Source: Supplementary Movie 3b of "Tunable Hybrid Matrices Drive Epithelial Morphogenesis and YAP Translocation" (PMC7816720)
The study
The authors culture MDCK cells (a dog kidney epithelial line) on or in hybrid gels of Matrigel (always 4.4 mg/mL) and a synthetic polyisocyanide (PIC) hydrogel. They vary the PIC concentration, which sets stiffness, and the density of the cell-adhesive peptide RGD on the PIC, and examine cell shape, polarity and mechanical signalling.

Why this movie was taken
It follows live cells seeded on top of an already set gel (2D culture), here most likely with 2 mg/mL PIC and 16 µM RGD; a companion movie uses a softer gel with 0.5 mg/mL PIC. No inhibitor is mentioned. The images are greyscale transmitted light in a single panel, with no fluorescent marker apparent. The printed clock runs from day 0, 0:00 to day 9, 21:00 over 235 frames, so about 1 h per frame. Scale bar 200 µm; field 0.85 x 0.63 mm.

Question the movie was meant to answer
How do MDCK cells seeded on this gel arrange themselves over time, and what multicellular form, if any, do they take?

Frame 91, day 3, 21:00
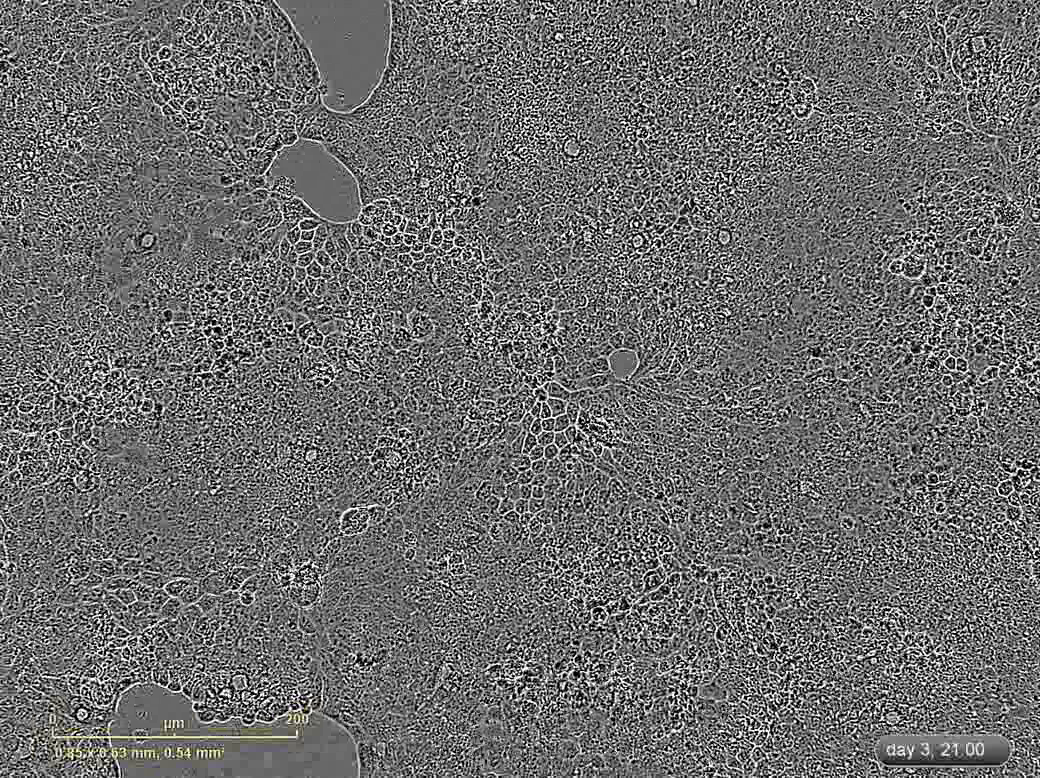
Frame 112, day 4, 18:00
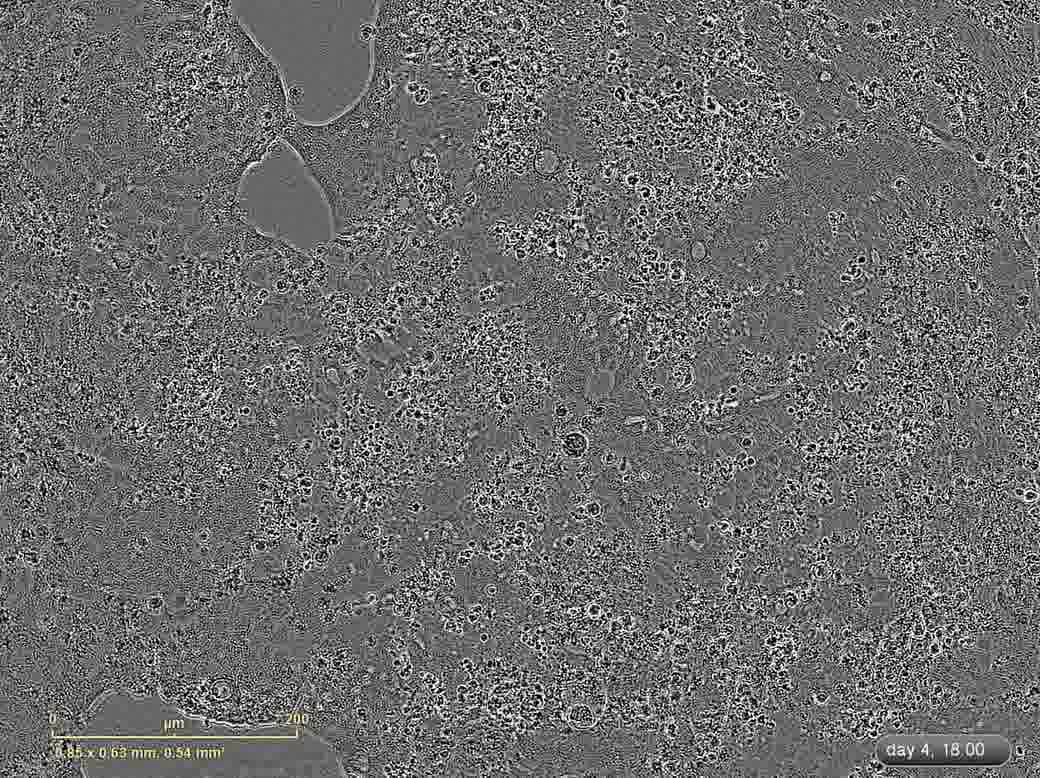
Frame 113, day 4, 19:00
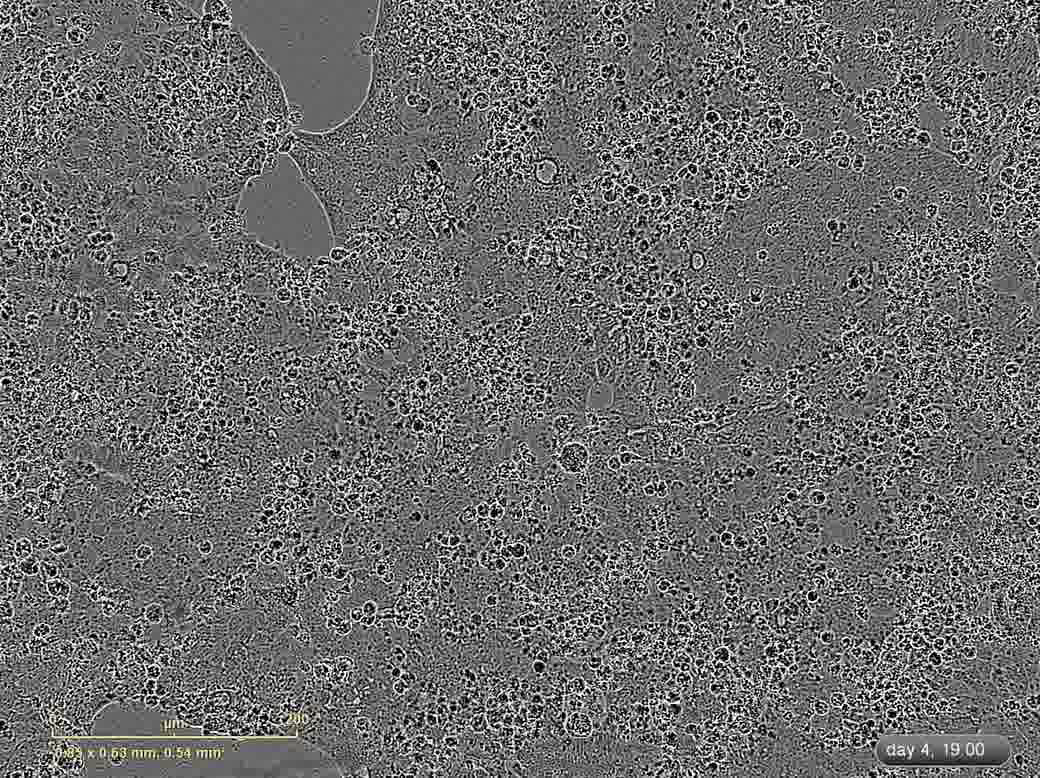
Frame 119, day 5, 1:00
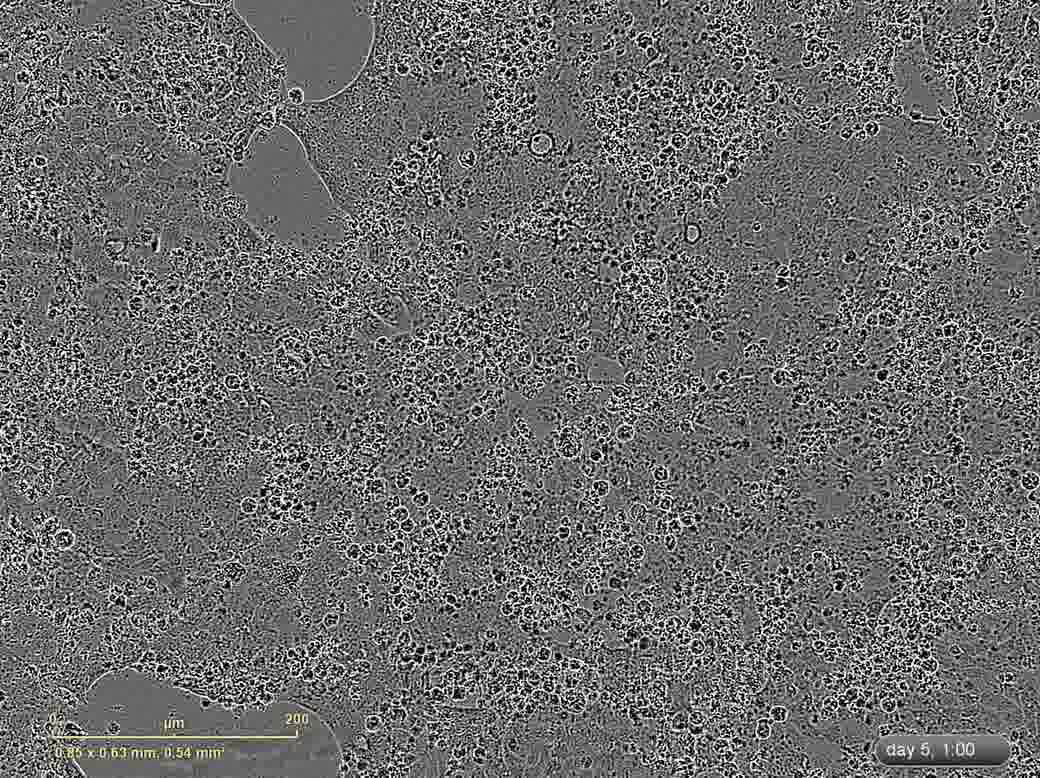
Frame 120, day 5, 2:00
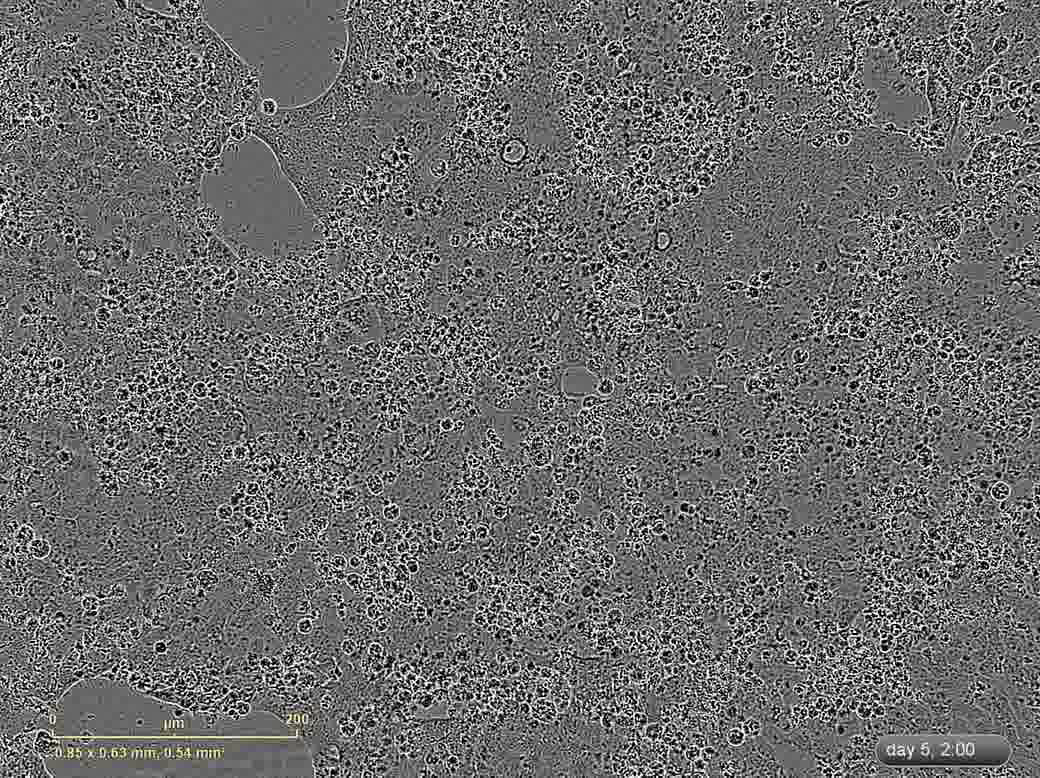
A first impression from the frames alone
A nearly closed epithelial gap stalls at about one cell width, then reopens without any added perturbation. Seen: the gap shrinks to about 16-18 µm (around day 4, 6:00-12:00) but never seals, although far larger gaps closed earlier. It then reopens to about 70-80 µm by day 7. Fine lines radiate from its rim during the stall. Known: small epithelial gaps normally seal by crawling and purse-string contraction, and tissue tension that beats adhesion can cause dewetting. Inference: the stall may be a balance point where rim contraction equals pull from the sheet, which later loses. A local patch of gel that cells cannot grip is an alternative. No drug addition is mentioned, so the reversal appears spontaneous, though medium ageing or exchange is unknown.

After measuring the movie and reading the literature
Nearly closed gap in cell sheet reopens
In the one usable ten-day film of kidney cells on a soft gel, a hole in the cell sheet shrinks to about one cell width, does not visibly seal, and then widens again as the other openings in the same field also draw apart, for a cause the film does not show.

What could not be tested comes first: there is one field, one movie with a sheet, and no force, viability, bead or z data, so the cause is inferred.

MDCK cells on the soft gel merge into a sheet by day 3, leaving a few openings. The central one closes from about 130 µm (frame 61) to under 30 µm (frame 76), creeps from 23 to 14 µm between frames 79 and 108, and from about frame 118 widens to 52-55 µm of clear floor, about 80 µm rim to rim by eye. It is the same gap: its offset from a neighbouring opening stays constant through stage jumps. The observation stands, 1 of 1 gap, but it is a slow approach to a minimum rather than a flat stall, and the minimum is near the detection limit. A brief thin seal around frames 109-117 cannot be ruled out.

The reversal is not private to this gap. Of four old openings, three enlarge by measurement. The fourth, at bottom left, is mixed: its upper rim retreats and it looks wider, but its visible area does not grow, under the scale bar and frame edge. At least two new openings appear at upper right from frames 114-126. This argues against a purely local non-adhesive patch. Dark round bodies increase before the turn, then level off rather than rise further.

I favour late retraction of this sheet, with culture decline a likely cause. The paper's fixed day-4 sheets on this gel show actin-rich, smooth opening edges that blebbistatin disrupts, so contractile edges are plausible; but such edges could also close a hole, so they do not explain the reversal. The first reader's balance point is possible and untested; the radial lines were present by frame 67, well before the near-arrest. 'Without any added perturbation' is unproven: frame 112 is defocused, just before the central gap widens, though the top and neighbouring openings had begun earlier. Some new outlines could be blisters, and the reopened floor is less blank at frame 154 than bare gel. After frame 170 bodies fill the outline while its rim persists.

The paper shows openings only as still images and captions the movie as sheet formation; in what I read it does not report reopening. The nearest opened paper, PMC13469578, already describes spontaneous, sometimes persistent holes in MDCK sheets on soft gels. What is left is the days-long closing-then-reopening of one left-over gap, seen once: a modest new case of a known kind.

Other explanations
1. Culture decline (death, rounding, spent medium) thins the sheet. For: dark round bodies rise from f85; no medium change described for the movie. Against: rims stay smooth and bright; body measure plateaus and dips while gaps widen fastest. May be the cause behind the retraction; ~45% as main contributor. Test (viability, refed well) cannot be run.
2. Disturbance at f112 (day 4, 18:00): one defocused frame (dark-blob fraction 0.026 to 0.012 and back to 0.027) just before the central gap widens. For: timing; new openings follow at f114-126. Against: top opening already widening by f87-94 and the neighbour slightly by f103-110. ~20% as trigger or accelerator. 'Without any added perturbation' is unproven.
3. Local patch the cells cannot grip. For: would explain non-sealing. Against: does not explain widening there or new holes in covered floor. ~10% as sufficient.
4. Fluid-filled blisters (domes) out of focus rather than holes. For: smooth outlines, bodies overlapping rims, fading outlines. Against: central gap is continuous with bare floor left since day 2; mean grey stays near bare gel (SD 5.3 at f61, 8.1 at f138, but 14.9 at f154, which counts against a clean bare floor). ~15% for new upper-right openings, ~10% for the central one. Z-stack needed; cannot be run.
5. Drift, wrong gap or compression: ~3%, excluded for the main change by offset and null.
6. Gel stretch: untestable, no beads; ~10%.

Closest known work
Nearest opened: PMC13469578 (passages), a phase-field model that reports published experiments in which MDCK sheets on soft polyacrylamide spontaneously form holes while stiffer gels keep them confluent; holes close or persist depending on friction and activity. Same: MDCK, soft gel, uninjured holes, some long-lived. Differs: holes nucleate in confluent sheets from nematic defects over hours. Left as new: only the days-long sequence of one left-over gap closing to cell width and then reopening. The experimental paper it cites was not found and not opened, so it may contain this.
PMC4309897 (passages): purse-string closure of gaps over non-adherent floor. Same: contractile rim. Differs: no reopening in passages read.
PMC10008632 (passages): smooth-muscle sheets open holes by contractility and dewet. Differs: cell type, glass.
PMC8514103 (passages): RAS-driven dewetting of MCF10A on soft gel. Differs: oncogene, micropattern edge.
PMC13404738: abstract only, growth-driven gap closure.

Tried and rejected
Simple local-SD segmentation lost the gap in many frames at f100-119; replaced by radial outlines with a null. Phase correlation was unreliable for registration; a neighbouring opening served as landmark. Repeated frames: none. Flat stall rejected: 23 to 14 µm over about 25 h. Clean re-closure after f170 rejected: rim stays while bodies fill it. My earlier claims that every opening widens and that larger openings turn first are withdrawn or narrowed: the bottom-left opening, one of the largest, does not grow in visible area and is not the first to turn.

